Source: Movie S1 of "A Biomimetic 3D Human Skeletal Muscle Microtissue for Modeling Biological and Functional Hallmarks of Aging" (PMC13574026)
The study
The authors embed primary human skeletal muscle cells from a 17-year-old or a 68-year-old male donor in gel made from decellularized porcine muscle matrix, hold it between 3D-printed PCL anchors, and compare the resulting young and aged strip-shaped constructs.

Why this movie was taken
It is part of the live calcium imaging. Cells carry the calcium sensor GCaMP6 (green, brighter when calcium rises) under the muscle-specific MHCK7 promoter. After 14 days of differentiation, a construct in calcium- and magnesium-free DPBS is given 100 mM acetylcholine and filmed by time-lapse fluorescence microscopy. The single panel shows one construct as a green horizontal band on black. There are two such movies, one young and one aged; file order suggests this is the young one, but no label confirms it. No clock, scale bar or mark of acetylcholine addition is visible in the frames provided; the frame interval is not stated.

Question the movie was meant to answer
Does the construct's calcium signal change when acetylcholine is added, and if so when, where and how strongly?

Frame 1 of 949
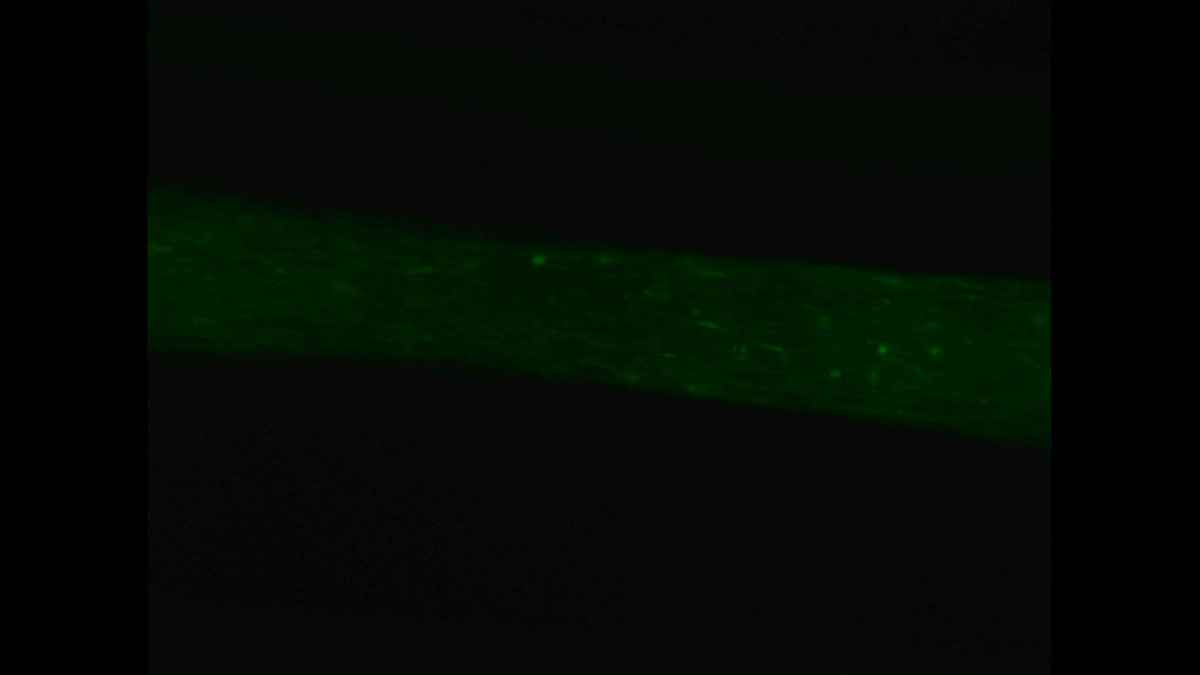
The construct is a strip of human muscle cells in decellularized muscle matrix, held between anchors outside this view. The tension along the strip probably helps myoblasts align and fuse into myotubes. GCaMP6 under MHCK7 reports cytosolic calcium mainly in cells that have entered the muscle programme, so undifferentiated cells should stay largely dark.

In skeletal muscle generally, acetylcholine opens nicotinic receptors, sodium enters and the membrane depolarizes. Voltage-sensing Cav1.1 channels then open ryanodine receptors mechanically, and the sarcoplasmic reticulum releases calcium that drives contraction until SERCA pumps it back. This coupling does not require calcium entry, so in calcium-free DPBS a rise would come mostly from internal stores. The experiment therefore tests whether these cells have working receptors, excitable membranes and filled stores, without a nerve. In other engineered human muscle bundles carrying the same sensor and promoter, an acetylcholine bolus does release calcium, and the receptor blocker tubocurarine reduces it (PMC4337710).

The tissue now looks close to rest: GCaMP6 signal is low along the whole strip, with only scattered brighter streaks and a few rounded spots. The thin streaks lie mostly along the strip, as expected of aligned myotubes, while the rounded spots may be unfused, damaged or strongly expressing cells. One frame cannot separate high calcium from high sensor expression, and nothing marks whether acetylcholine has been added, so this is a low-activity state but not an established pre-drug baseline.

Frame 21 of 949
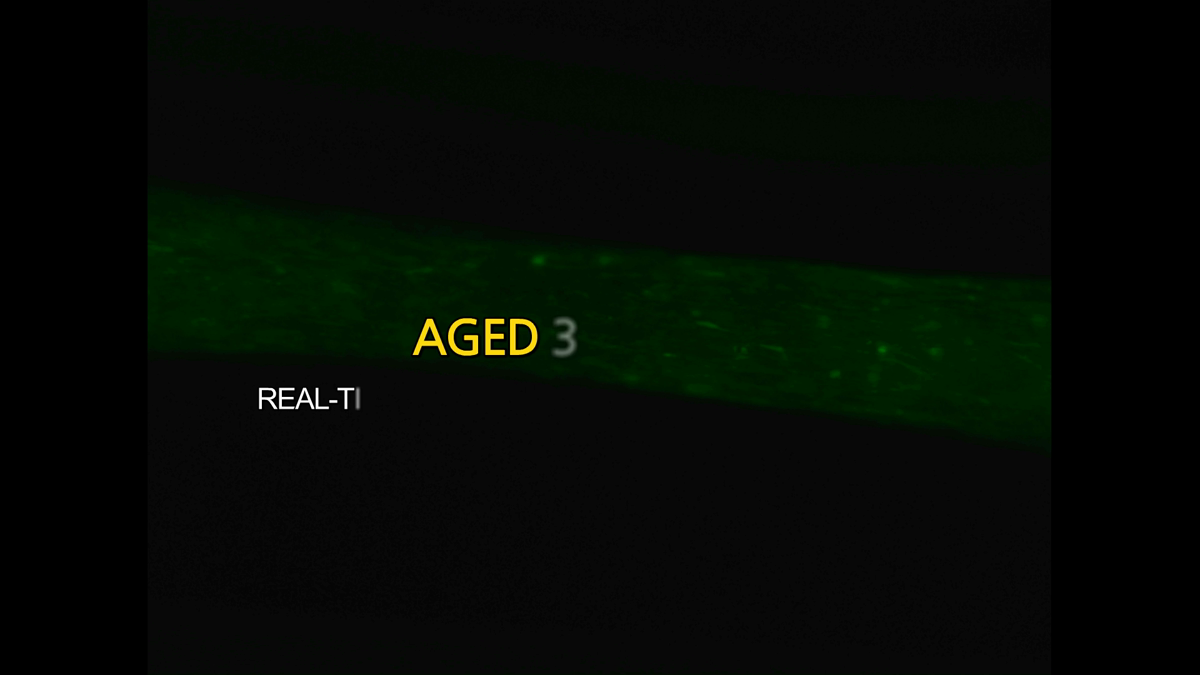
The muscle cells stay at their low level: the same streaks and rounded spots keep nearly the same GCaMP6 brightness and position, with no flash, travelling wave or twitch. The fine noise over the tissue changes from frame to frame, so this is moving footage rather than a held picture, and the myotubes in view are truly quiet over these 20 frames. The footage carries no mark of acetylcholine, however, so the quiet cannot be placed before or after the drug.

The title reads "AGED", so this is apparently the construct from the 68-year-old donor, not the young one that file order suggested. In other work, aged muscle shows weaker coupling between Cav1.1 and the ryanodine receptor, leakier ryanodine receptors and reduced calcium release (reviewed in PMC11961898). Those defects could make a later rise smaller or patchier, but the dim tissue shows none of them, since brightness also depends on sensor expression and the number of differentiated cells.

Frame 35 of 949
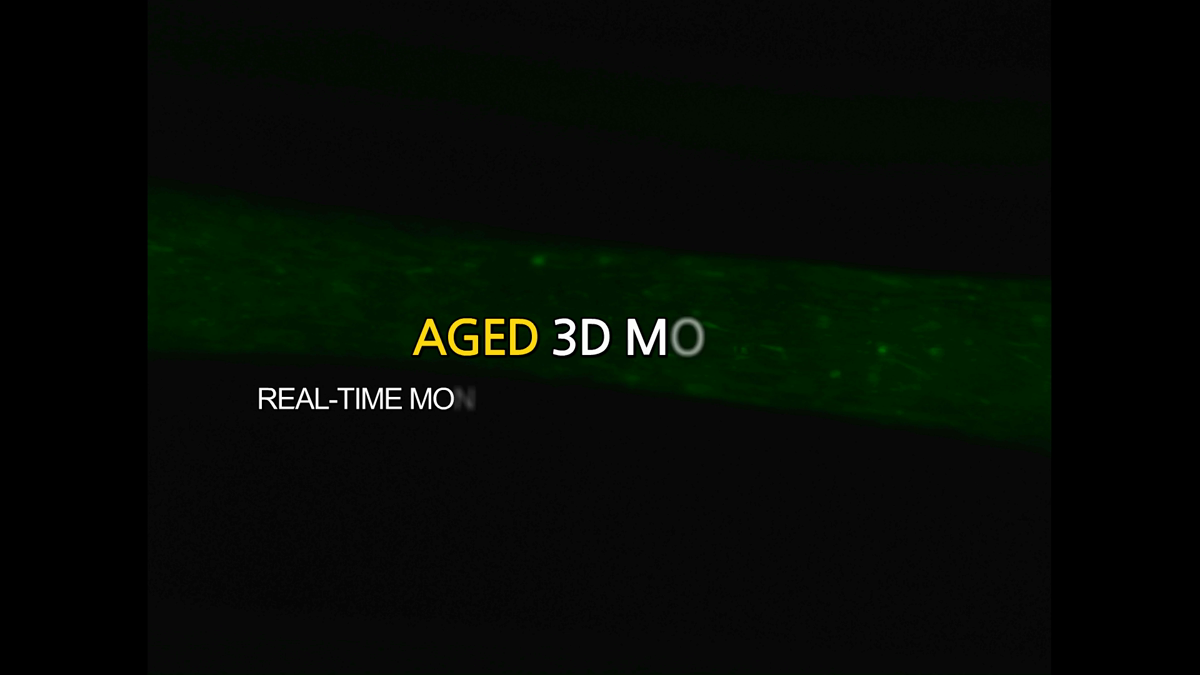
The aged construct's visible muscle cells remain quiet: the rounded cells near the strip's edge and the aligned streaks between them keep the same GCaMP6 signal and position, and no uncovered region brightens or shortens. Cells lying under the lettering cannot be judged.

Because the footage is moving, this steadiness means the visible cells' pumps are balancing any leak, presumably with SERCA returning calcium to the sarcoplasmic reticulum and membrane transporters exporting the rest. In calcium-free DPBS, exported calcium cannot be replaced from outside, so stores may slowly run down during recording, though this signal cannot show how full they are. The title is still being written and gives no time for acetylcholine, so the quiet does not say whether the receptors have been stimulated.

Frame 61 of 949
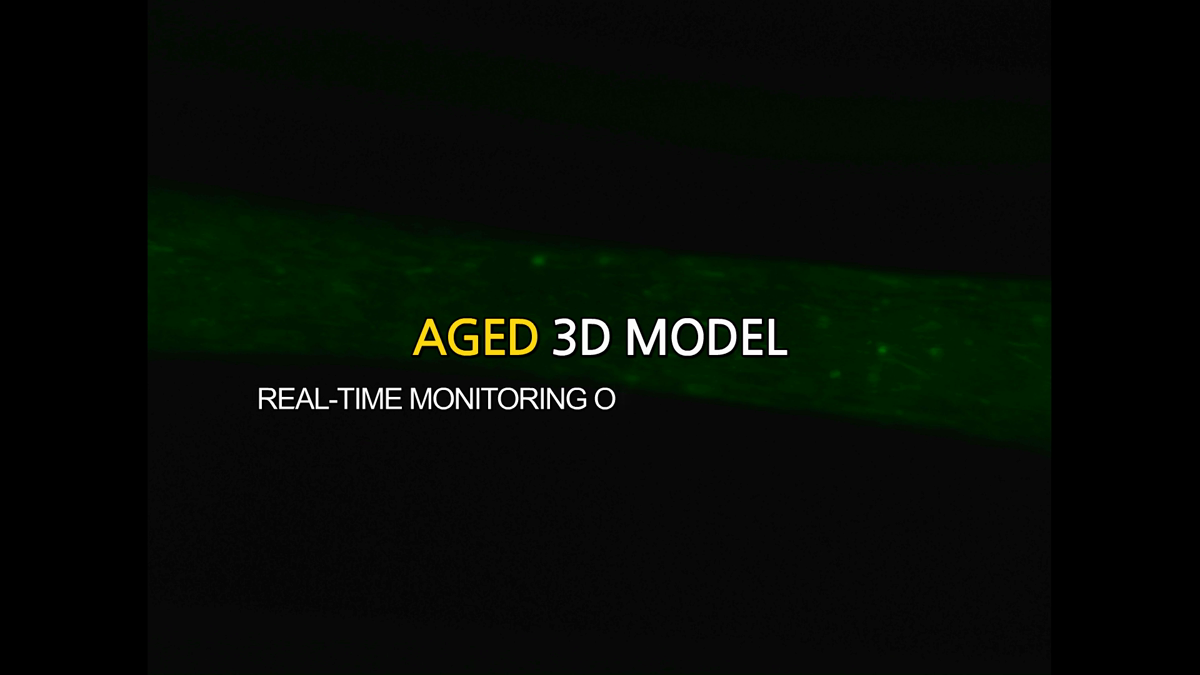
The aged muscle cells show no tissue-wide calcium response: the brightest rounded cells and the thin aligned streaks keep their GCaMP6 brightness and position, and the strip neither brightens nor shortens. One small cell between the main cluster of rounded cells and the strip's edge begins to lose signal by frame 61, about a tenth below its starting level, so at least this cell is probably pumping calcium away rather than resting. The completed heading, "AGED 3D MODEL", supports the reading of the donor.

The scattered cells give a useful reference for what follows. If acetylcholine opens receptors across the tissue, dim areas between these cells should brighten too. If only a few myotubes are excitable, the rise should stay in separate streaks. Because the drug must diffuse in through the matrix, cells at the strip's surface would probably respond before those in its core, although widefield-like blur could hide that order. None of this is visible yet.

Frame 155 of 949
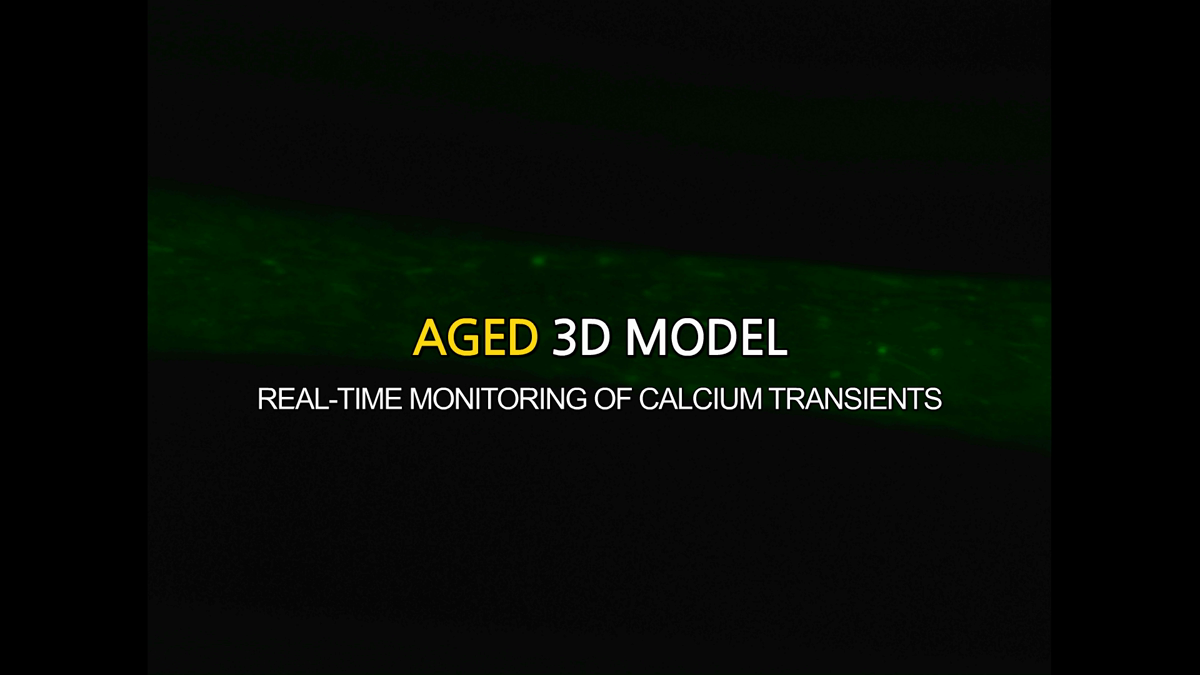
Single muscle cells change their calcium here while the rest of the strip stays quiet. The small cell between the main cluster and the edge keeps losing GCaMP6 signal until about frame 111, roughly a fifth below its start, then regains nearly all of it by 141–151. It is therefore cycling slowly rather than holding one level. Far from that cluster, one short streak brightens by about a third, rising between 143 and 149 and staying bright to 155. That is a real release in one elongated cell, probably from its sarcoplasmic reticulum since the bath has no calcium.

Neither event spreads to neighbours, and the strip does not shorten. The strip as a whole dims by a few percent, along with the empty background, which suggests bleaching or illumination rather than a fall in resting calcium. The finished title announces calcium transients but gives no time for acetylcholine, so these events could be spontaneous or drug-evoked.

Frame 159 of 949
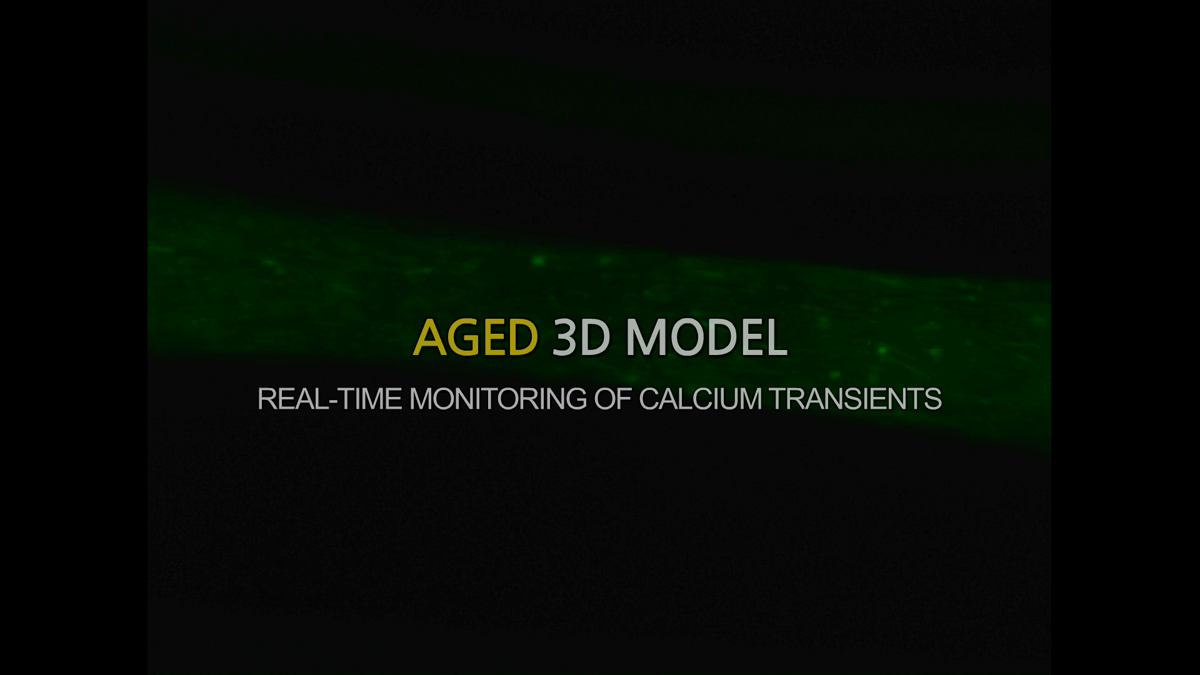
The short elongated cell that had just released calcium keeps its raised GCaMP6 signal over these four frames, neither growing nor spreading, so its release or slow clearance outlasts the first rise. The other rounded cells and aligned streaks keep their positions and nearly the same pattern, and the strip neither brightens nor shortens.

The title is now fading and the picture is being blended into the next shot. Small brightness shifts in the remaining cells should therefore not be read as calcium being pumped back into stores or as bleaching of the sensor. A fair reference for the acetylcholine response should be taken once the title has gone and the brightness has settled.

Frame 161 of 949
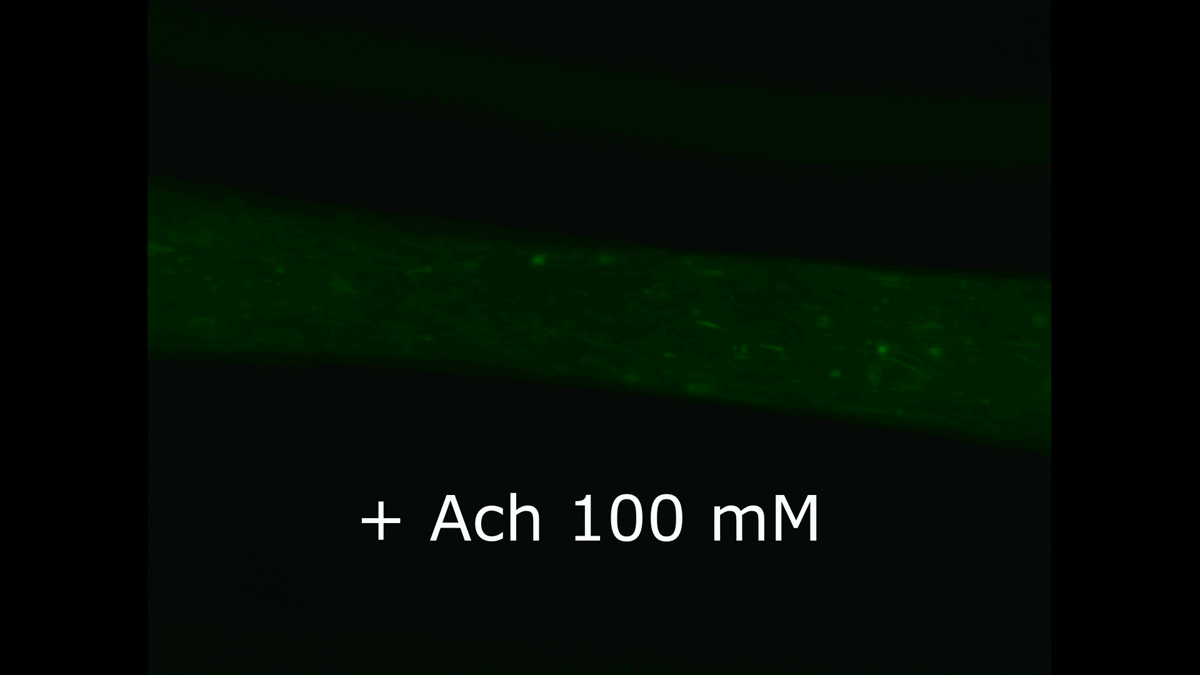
The movie now marks acetylcholine addition with "+ Ach 100 mM", but the aged muscle cells show no clear calcium response yet. The rounded cells keep their place and nearly the same GCaMP6 signal, and the strip does not shorten. The streaks that the title hid are newly uncovered rather than newly active. The short streak that was bright under the title is suddenly back near its lower level, but it drops exactly at the change of shot. That step marks a jump in the recording, not calcium clearance, and this labelled shot is the better reference for what follows.

The label does not show when acetylcholine reaches the cells, which may still depend on mixing and diffusion through the matrix. Muscle nicotinic receptors generally respond to micromolar acetylcholine, so 100 mM should saturate them and then desensitize them. Any response could therefore start strongly and fade despite continued drug. Such a dose also raises osmolarity, which might itself disturb calcium.

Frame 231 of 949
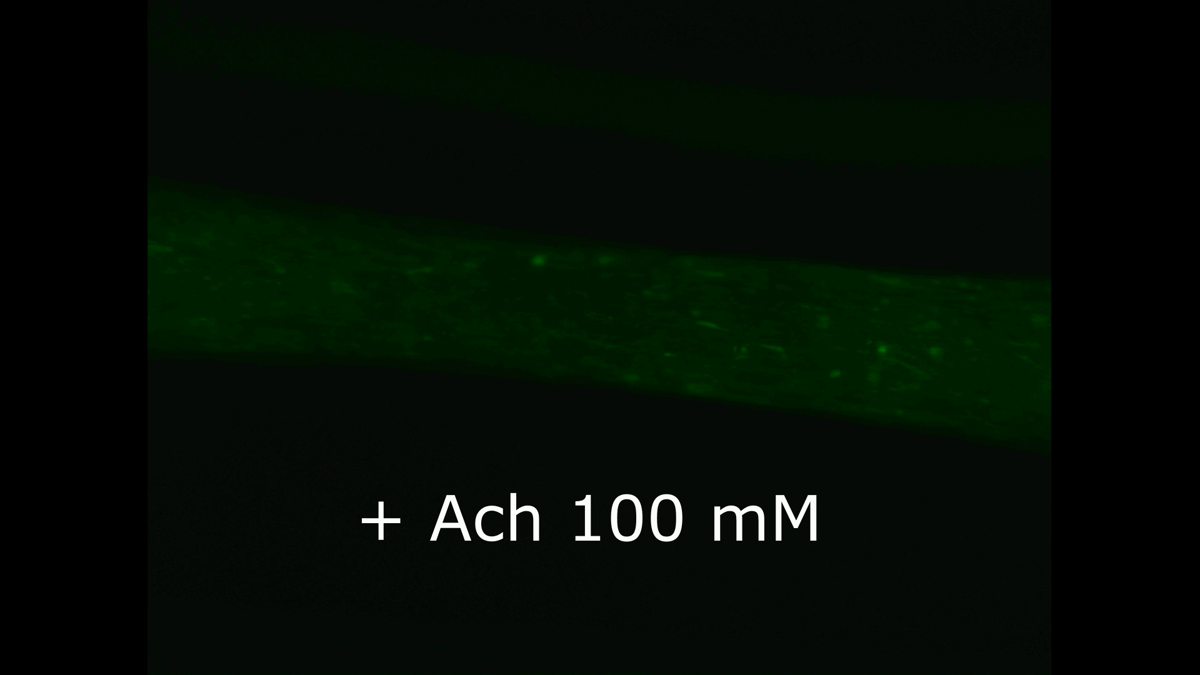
The aged muscle cells have not responded as a tissue in the 70 frames since the acetylcholine label appeared: no measurable area of the strip brightens, dim areas between the cells stay dim, and the strip neither shortens nor shifts. Only the small cell between the main cluster and the edge changes, dipping by about a tenth near frame 211 and starting to recover, as in its earlier slow cycle. That change and the shifting noise show live footage, so the silence is real for this stretch.

The young construct in the companion movie behaves differently under the same label: cells along much of its length light up within about 10 frames, and the signal peaks about 40 frames after the label. In muscle generally, the steps from receptor opening to calcium release take only milliseconds, so slow coupling inside the cells would not explain the aged silence. Few functional receptors, poor excitability, depleted stores or later drug arrival could. With unknown frame intervals and one construct of each age, this cannot yet be called an ageing defect.

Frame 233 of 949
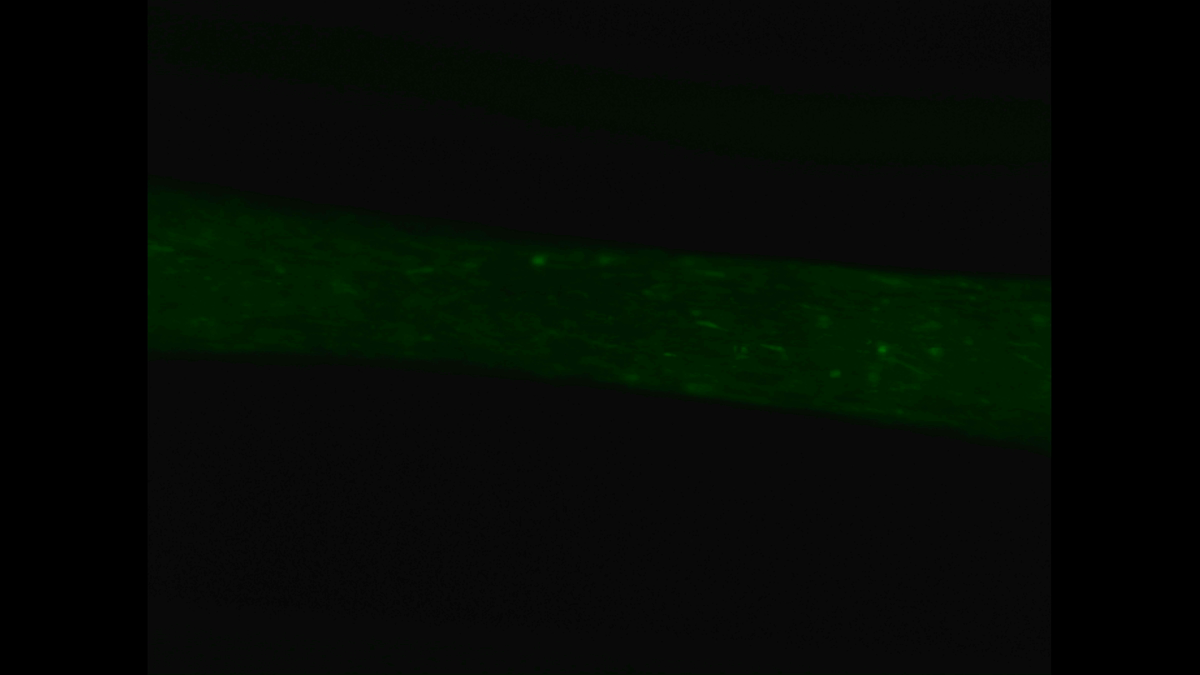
The aged muscle cells still show no tissue-wide calcium response as the acetylcholine label disappears: the same rounded cells and aligned streaks keep their places, and the strip does not shorten. The slightly lower signal of a few rounded cells should not be read as calcium uptake into stores, because the empty background loses its tint at the same moment, as expected when a label overlay is removed.

The tissue pattern otherwise runs on without a jump, including the slow recovery of the small cell between the main cluster and the edge. The labelled stretch and this one therefore look like one continuous recording, and the 70 quiet frames probably belong to the time after the label. The myotubes are near rest, with most release channels closed, and acetylcholine is either not yet at enough receptors or not producing a detectable release. A true response should now brighten particular cells or regions while the empty background stays constant.

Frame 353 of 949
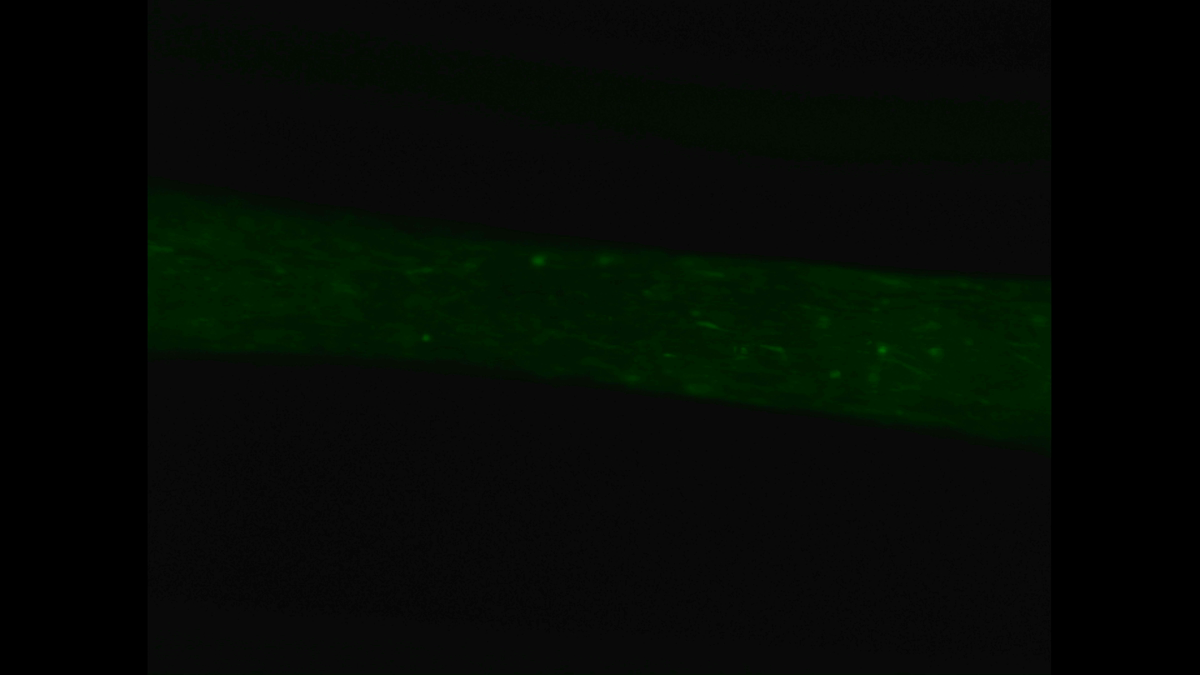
A few individual muscle cells now change their calcium while the aged tissue stays near baseline. A small cell near the strip's edge gives the strongest rise: dim at frame 273, it is clearly brighter by 293, gains about half of its starting GCaMP6 signal by 313–333, and only slightly fades by 353. Others move the opposite way. The small cell between the main cluster and the opposite edge holds its signal to about 300 and then loses a fifth of it by 350, and a faint cell between two rounded cells at that edge dims by about 315, probably as SERCA reclaims calcium. Neighbours do not follow and the strip does not shorten.

This stretch repeats, frame for frame, footage already seen under the title, so the title did not show the tissue before acetylcholine. With little calcium outside, the edge cell's rise probably comes from its own stores. Its compact, lasting signal suggests a small or poorly fused cell with sustained release or slow clearance, more than a twitch-like transient. It could be an early acetylcholine response in a superficial cell, but spontaneous release or calcium overload in a stressed cell would look the same.

